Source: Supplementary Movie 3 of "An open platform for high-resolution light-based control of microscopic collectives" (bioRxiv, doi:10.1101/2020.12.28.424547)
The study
The authors build a low-cost device, the DOME, in which a camera images light-responsive microagents and a digital projector returns light patterns computed from their positions. They test it with living colonies of the alga Volvox (350–500 µm in diameter).

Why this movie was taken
It is the demonstration of light-based stigmergy, meaning agents marking their environment. Each colony is tracked and cyan light is projected over the path it has already taken. Colonies swim in a square well 7.75 mm wide and 1.5 mm deep, which allows free movement in x-y and some in z. The sample is lit by a uniform dim red projection from off axis, so colonies appear bright red on a dark background; cyan is projected trail light. Colours show the light falling on objects, not a fluorescent reporter. Single view, no clock or scale bar. The typical camera-to-projector loop takes about 0.25 s, but the movie's playback rate is not stated; magnification is probably 9X. Small specks are not identified in the paper.

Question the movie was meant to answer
Can the device project trails along the paths of moving colonies, and how do colonies move in relation to the projected light?

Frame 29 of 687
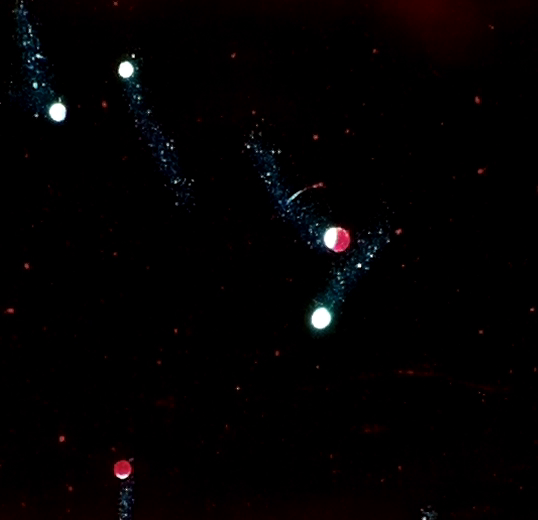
Each disc is a living Volvox colony: a sphere of extracellular matrix whose surface carries hundreds to thousands of somatic cells, each with two flagella. In Volvox generally, the flagella beat in a coordinated way that drives the colony forward while it spins about its anterior–posterior axis. No central controller steers it. Each somatic cell senses light through its eyespot and channelrhodopsins, which respond to blue-green and hardly to red, and changes its own beating. Because rotation carries cells in and out of the light, these local changes can turn the whole colony.

The red illumination should therefore reveal colonies with little photostimulation, while the cyan trails are a potential signal. They stand in for a chemical mark, and the experiment asks whether they follow each swimmer and whether colonies move differently around them.

Marking began around frame 5, and five colonies now each end a trail. The upper-left one has crossed a mark left by a colony that already swam out. The large colony near the centre is lit only on its rear half and a lower one only at its rim, probably because they outrun the projection. Flagellar thrust already differs between lit colonies. A small colony near the top lost nearly all its speed within about six frames as light covered it, and is still halted, whereas a fully lit neighbour right of centre lost under a fifth.

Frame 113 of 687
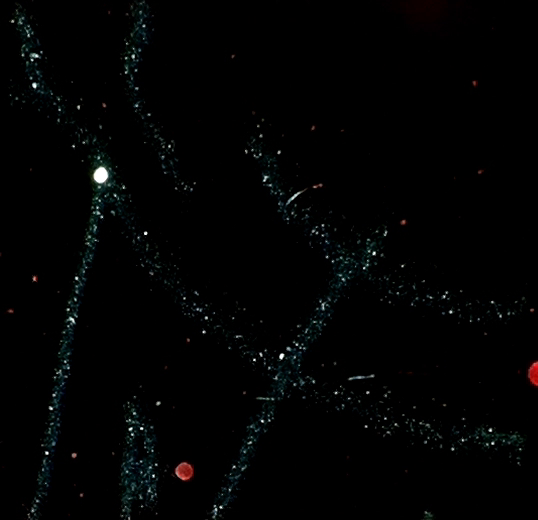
Colonies answer trail light very unequally, from no visible change to near-arrest. The half-lit colony near the centre crossed a neighbour's trail, briefly fully lit, without slowing, then left. The colony from the upper left later crossed that same trail and kept its speed and gentle curve. The neighbour itself swam down steadily, fully lit most of the way. By contrast, the small colony near the top paused twice while lit. A lower colony stopped within about six frames as light covered it, rested about 20 frames, restarted still lit, doubled back beside its own trail, paused again and is now swimming off unlit.

Projection lag can explain part of the pairing, since a fast colony outruns its mark and a stopped one is caught up. A newcomer from the lower left is harder to explain that way: it was lit from about frame 91, swam on, and stopped only about 16 frames later, on reaching an older trail.

In other Volvox work, sudden light cuts swimming to 35–45% within a second, with recovery in 3–4 s (PMC2920248). In the study's motion-control movie, pulsed colonies likewise drop to about 40% while unpulsed neighbours hold speed. Light-slowing is therefore plausible here, but arrests this complete and long may have another cause. A large unlit colony is entering from the right.

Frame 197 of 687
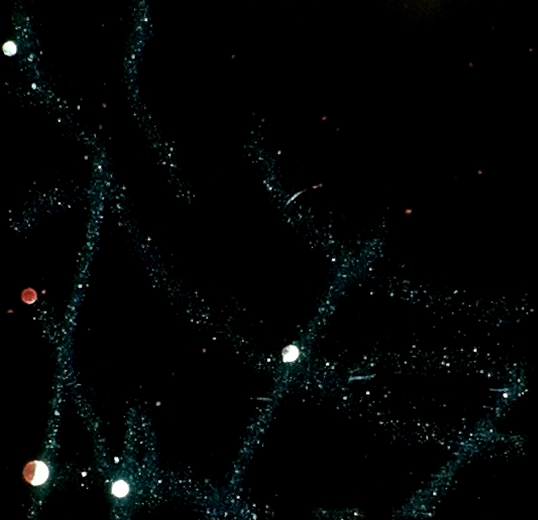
Some colonies cross trail light at undiminished thrust while others stall in it. A small colony in the lower left crossed an old trail at nearly constant speed and heading. Its lit half mostly faced backward. In other Volvox work the front cells carry the largest eyespots and rear cells barely respond (PMC2920248), so a lagging projection probably stimulates the less responsive rear. Two large colonies also swam fast and fully lit: one from the right edge out through the bottom, and another, possibly the same one returning, along the bottom where trails overlap. Existing marks, as well as slowness, can therefore light a swimmer.

The colony that had halted on the old upper-left trail stayed there, fully lit, for about 30 frames, then swam off sideways into darkness and out of view. Its flagella can evidently resume thrust after sustained light, consistent with the adaptation known in Volvox, though the end of a spontaneous pause fits equally well. Another colony, entering from the right, was fully lit while still at full speed, lost about nine-tenths of it over the next 20 frames, and sped up again still lit. Light came first there, so lag alone is a poor explanation.

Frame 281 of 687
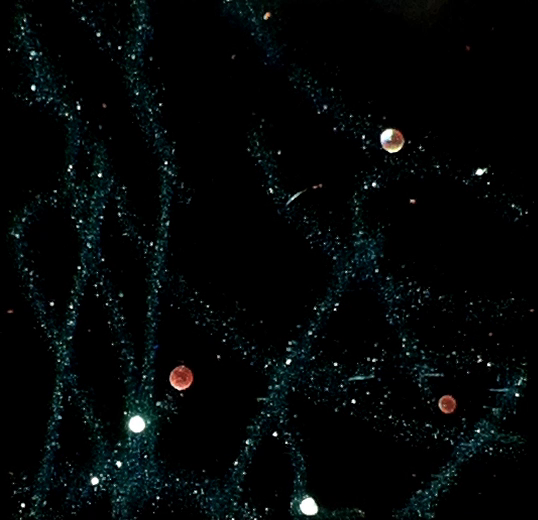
Flagellar thrust is not simply set by trail light, though one colony's speed now closely follows it. A newcomer from the right lost about two-thirds of its speed as light first covered it, surged back to full speed as it became half lit, then stopped within about four frames on reaching the old junction, fully lit. It paused for some ten frames before speeding off into darkness. Light reducing flagellar beating, with later adaptation, fits this well; projection lag could still contribute to the first slowing.

Other colonies behave differently. The one that had been nearly still at the upper left accelerated down the field while fully or almost fully lit, crossing older marks. A small fast colony swam up the left side mostly unlit and kept its speed through marks that lit it. A large colony, probably a returning one, crossed overlapping marks quickly. Another from the top swims steadily with mainly its rear lit.

The colony on the central junction swam down and halted at the bottom edge. It was half lit while already slowing and fully lit only at rest, which suggests the projection caught up with it rather than stopped it.

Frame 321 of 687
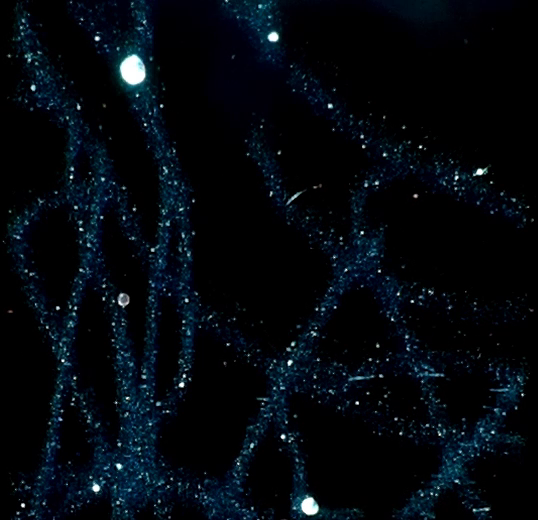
The colonies still generate strong thrust in trail light, but two now travel along existing marks rather than just crossing them. The large unlit colony swam up the left side, edged onto an older trail and followed it for several body diameters, fully lit and fastest at the end. The colony from the top likewise ran along an older trail to the right and left the field at nearly steady speed. If light falls first on one flank, reduced flagellar beating there could turn a colony toward it, as in ordinary Volvox phototaxis. But the large colony was already bending gently that way while unlit, so shared routes or chance could explain the match.

The large colony also slowed on the way: it lost over half its speed within about eight frames as light covered it, then recovered within another six while still lit. A brief photoresponse followed by adaptation would look like this. Two other colonies swam fast at that moment, so playback did not cause the dip, though lag could explain why light and slowing coincide.

A small colony entered at the bottom and swam up through the trails, partly lit. The resting colony at the bottom edge stays fully lit and still; this cannot separate light inhibition from contact with a surface or lost motility.

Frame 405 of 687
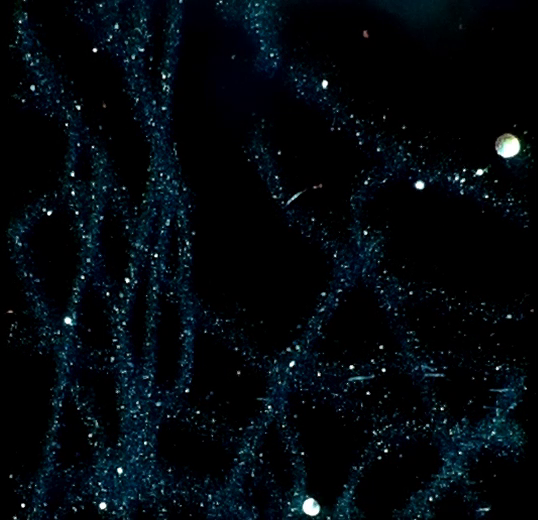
One colony gives the best hint yet of a photoresponse. A fairly large colony reached the old trails at the right with its leading side lit and a trailing sliver dark, and slowed as it became fully lit. It surged about fivefold as it slipped into darkness between marks, and stopped within about four frames once an older mark lit it again. It then restarted still lit, turned sharply and left through the bottom at high speed. Light on the responsive front cells could reduce flagellar thrust, with adaptation restoring it, though spontaneous stop-and-go swimming is not excluded.

Others need no darkness to go fast. The lower-centre colony lingered fully lit on an old mark, accelerated leftward, was briefly almost unlit, and was fastest when fully lit again on the left-hand marks. The small colony swam up and out, more often lit than not, losing about half its speed briefly on an older mark and regaining it while still lit. Colonies thus differ in sensitivity, or adapt at different rates.

The resting colony shows no recovery, making transient light-induced slowing alone a poor explanation. Another large colony, half-lit, is now at the upper right.

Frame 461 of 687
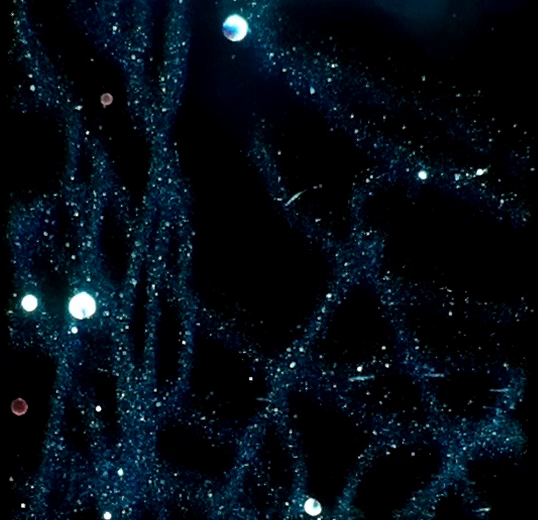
Colonies again respond unequally to the marks, so net flagellar thrust is not simply set by trail light. A large colony raced in from the left edge unlit, then with its trailing half lit. On reaching an older trail it became fully lit and lost over nine-tenths of its speed within about four frames, then moved on slowly, still lit. A colony at the bottom did the reverse, lingering lit on overlapping marks before speeding away to the upper left, unlit. Both fit light reducing flagellar beating. Lag predicts the second pairing, but the first colony was lit by a mark already there, so lag did not light it.

The upper-right colony argues against a uniform effect: it swam a straight course at constant, moderate speed, often lit mainly at the rear, and did not slow when fully lit on an old mark near the top. Rear lighting would stimulate the less sensitive cells, but its later full lighting suggests adaptation or low sensitivity.

A small colony followed an old trail down from the top, slowing to about half its speed, then turned sharply off it into darkness and sped up, so the mark did not hold it. The resting colony still shows no recovery.

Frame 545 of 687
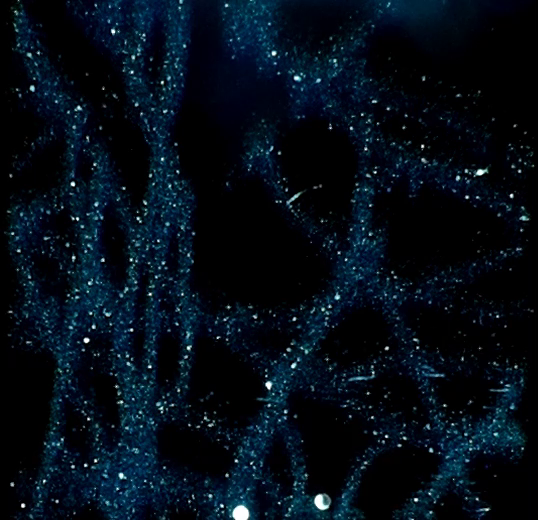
Colonies keep strong flagellar thrust in trail light, and one gives the clearest trail-following so far. A smaller colony paused fully lit at the upper right, then swam down onto older marks, bent with them through the central junction and followed them to the bottom edge. It sped up on the way, fully lit for much of the route, which argues against lasting light-slowing. Uneven flagellar responses could steer a colony along a mark, but one match may be chance.

The large colony that had nearly stopped set off again, partly or fully lit, and left through the top unlit. On the way its speed dipped by roughly a third each time old marks lit it and rose again in the dark gap between them, as a brief photoresponse would predict. Its smaller neighbour had halted on nearly the same mark, then accelerated rightward while still lit, before darkness. Adaptation could explain both restarts, as could a spontaneous pause ending.

The resting colony crept under one diameter, through weak thrust or passive drift. Its darkened sector is hard to attribute to lag at such low speed; the tracker may have lost it.

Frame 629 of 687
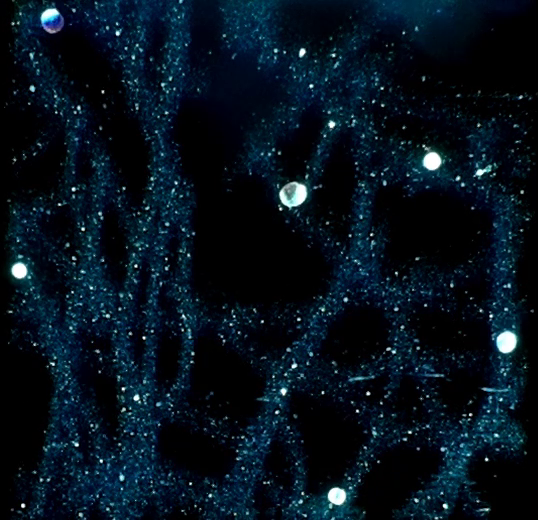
The colonies show both steady thrust through trail light and another close match to a mark. One colony swam from beside the resting colony toward the upper right at nearly constant speed while its lighting switched repeatedly between full and dark. Its flagella evidently kept their net thrust, so the light did not measurably slow this colony.

The upper-left colony lingered fully lit, accelerated, crossed mid-field unlit, then ran fully lit over old marks toward the right side with little loss of speed. There it turned sharply down a fresh trail left by a predecessor, and kept its speed for many body diameters. Its trailing half was lit just before the turn; unequal flagellar beating could have steered it. A shared flow or a boundary guiding both colonies, or chance, would also fit, although no wall is in view and colonies have entered across this edge.

A large colony entered from the top unlit and almost stopped while fully lit on old marks. It then regained high speed while still fully lit, becoming partly lit only later, which fits adaptation better than lag.

The resting colony still only creeps, even as a neighbour passes against or over it. Its lighting changes with almost no movement, so projection or tracking varies independently of swimming.

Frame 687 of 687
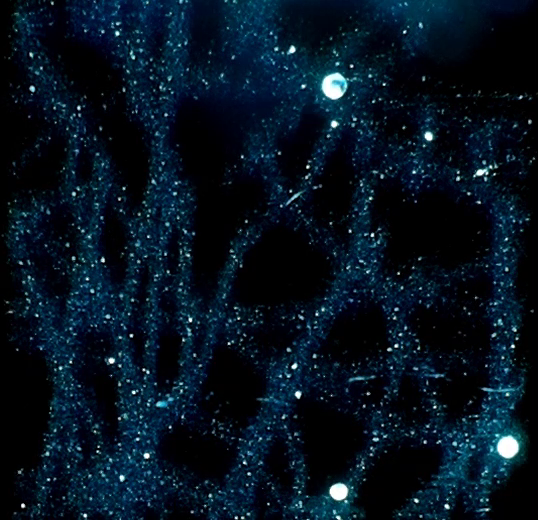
The colonies end the movie still driven mainly by their own flagellar programme. The upper-left colony gives the cleanest test: it crossed old marks lit, an unmarked gap dark, then marks again lit, with only modest, inconsistent speed changes and a gentle curve. Its net thrust was therefore little affected by this dose.

The central colony swam fast down to the left, at first partly lit with dark intervals, slowed as it became fully lit among overlapping marks, then moved fastest while still lit and left the field. A brief photoresponse followed by adaptation would fit, but the upper colony also covered less ground at that moment, so uneven playback may contribute.

The trail-following colony continued down the right-side mark and left. A newcomer then entered near there partly lit and swam up onto the marks, fully lit. Traffic in both directions along one mark is compatible with a shared route that has nothing to do with light. The resting colony barely moved.

The device evidently marks living swimmers, but without a displaced-trail or no-light comparison this movie cannot establish stigmergic steering.

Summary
Each Volvox colony is a self-propelled sphere whose flagellated surface cells supply thrust. In other work, these cells adjust their beating through eyespots and channelrhodopsins, so uneven light can steer a rotating colony without a central controller. Here, trail light stands in for a chemical mark.

Marking starts around frame 5; at frame 29, five colonies each end a trail and one small colony has halted as light covered it. By frame 113, marks outlast their makers; some colonies cross them unchanged, while one stops on an older trail and stays about 30 frames. From frames 197 to 281, colonies slow, pause and restart, often while lit, and one halts at the bottom edge. Some follow older marks: a large colony briefly by frame 321, and a smaller one through the central junction to the bottom by frame 545. By frames 405 and 461, two colonies stop within about four frames of being lit by an older mark, while others speed up or hold steady. By frame 629, one turns down a predecessor's trail. By frame 687, marks overlap into a network, leaving less contrast between visited and unvisited water, yet colonies still enter, cross and leave.

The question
The movie answers the question partly. It clearly shows that living colonies can be marked as they move: trails follow curved paths at frames 29 and 197, and early marks persist to frame 687. Projection is imperfect, since fast colonies often outrun it (half-lit at frames 29 and 197).

Some colonies change speed when they meet a mark. Up to frame 330, near-arrest of the otherwise mobile colonies was seen only when they were almost fully lit. Lag explains part of this, because a stopped colony is soon covered, but not stops on marks already present (by frames 113, 281, 405, 461) or light that arrived before slowing (by frames 113, 197). The study's motion-control movie supports light-slowing: pulsed colonies fall to about 40% of their speed and recover within several frames, while unpulsed ones do not change. The response is far from uniform: steady, moderate swimmers crossed marks unchanged (frames 197, 321, 461, 687). Steering is less clear. A few colonies follow marks (frames 321, 545, 629), but without a no-light or displaced-trail control, shared routes and chance remain alternatives, so stigmergic steering is not established.

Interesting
First, before about frame 330, a partly lit swimmer was nearly always lit on its trailing side; later, as old marks filled the field, this bias disappeared. Because front cells are the most photosensitive in other Volvox work (PMC2920248), a colony's own lagging mark may stimulate it weakly and other colonies' marks more strongly. I am confident of the lighting pattern, not of its effect. Projecting matched light onto front or rear would test it.

Second, several colonies slowed or stopped, then accelerated while still lit (by frames 281, 321, 405 and 629). In other work, speed recovers within 3–4 s of a light step (PMC2920248), so adaptation is a reasonable guess, but some pauses here may be spontaneous; my confidence is moderate. Timed light steps given independently of position, with flagella-driven flow imaged using tracer beads, would separate them.

Third, the colony at the bottom edge halted well before frame 281 and then only crept, moving roughly one to two diameters between frames 405 and 687, while neighbours swam. It may be adhering to a surface, damaged or weakly motile; I am sure of the near-arrest, not its cause. Darkness, gentle flow and high-magnification imaging of flagella would distinguish these.

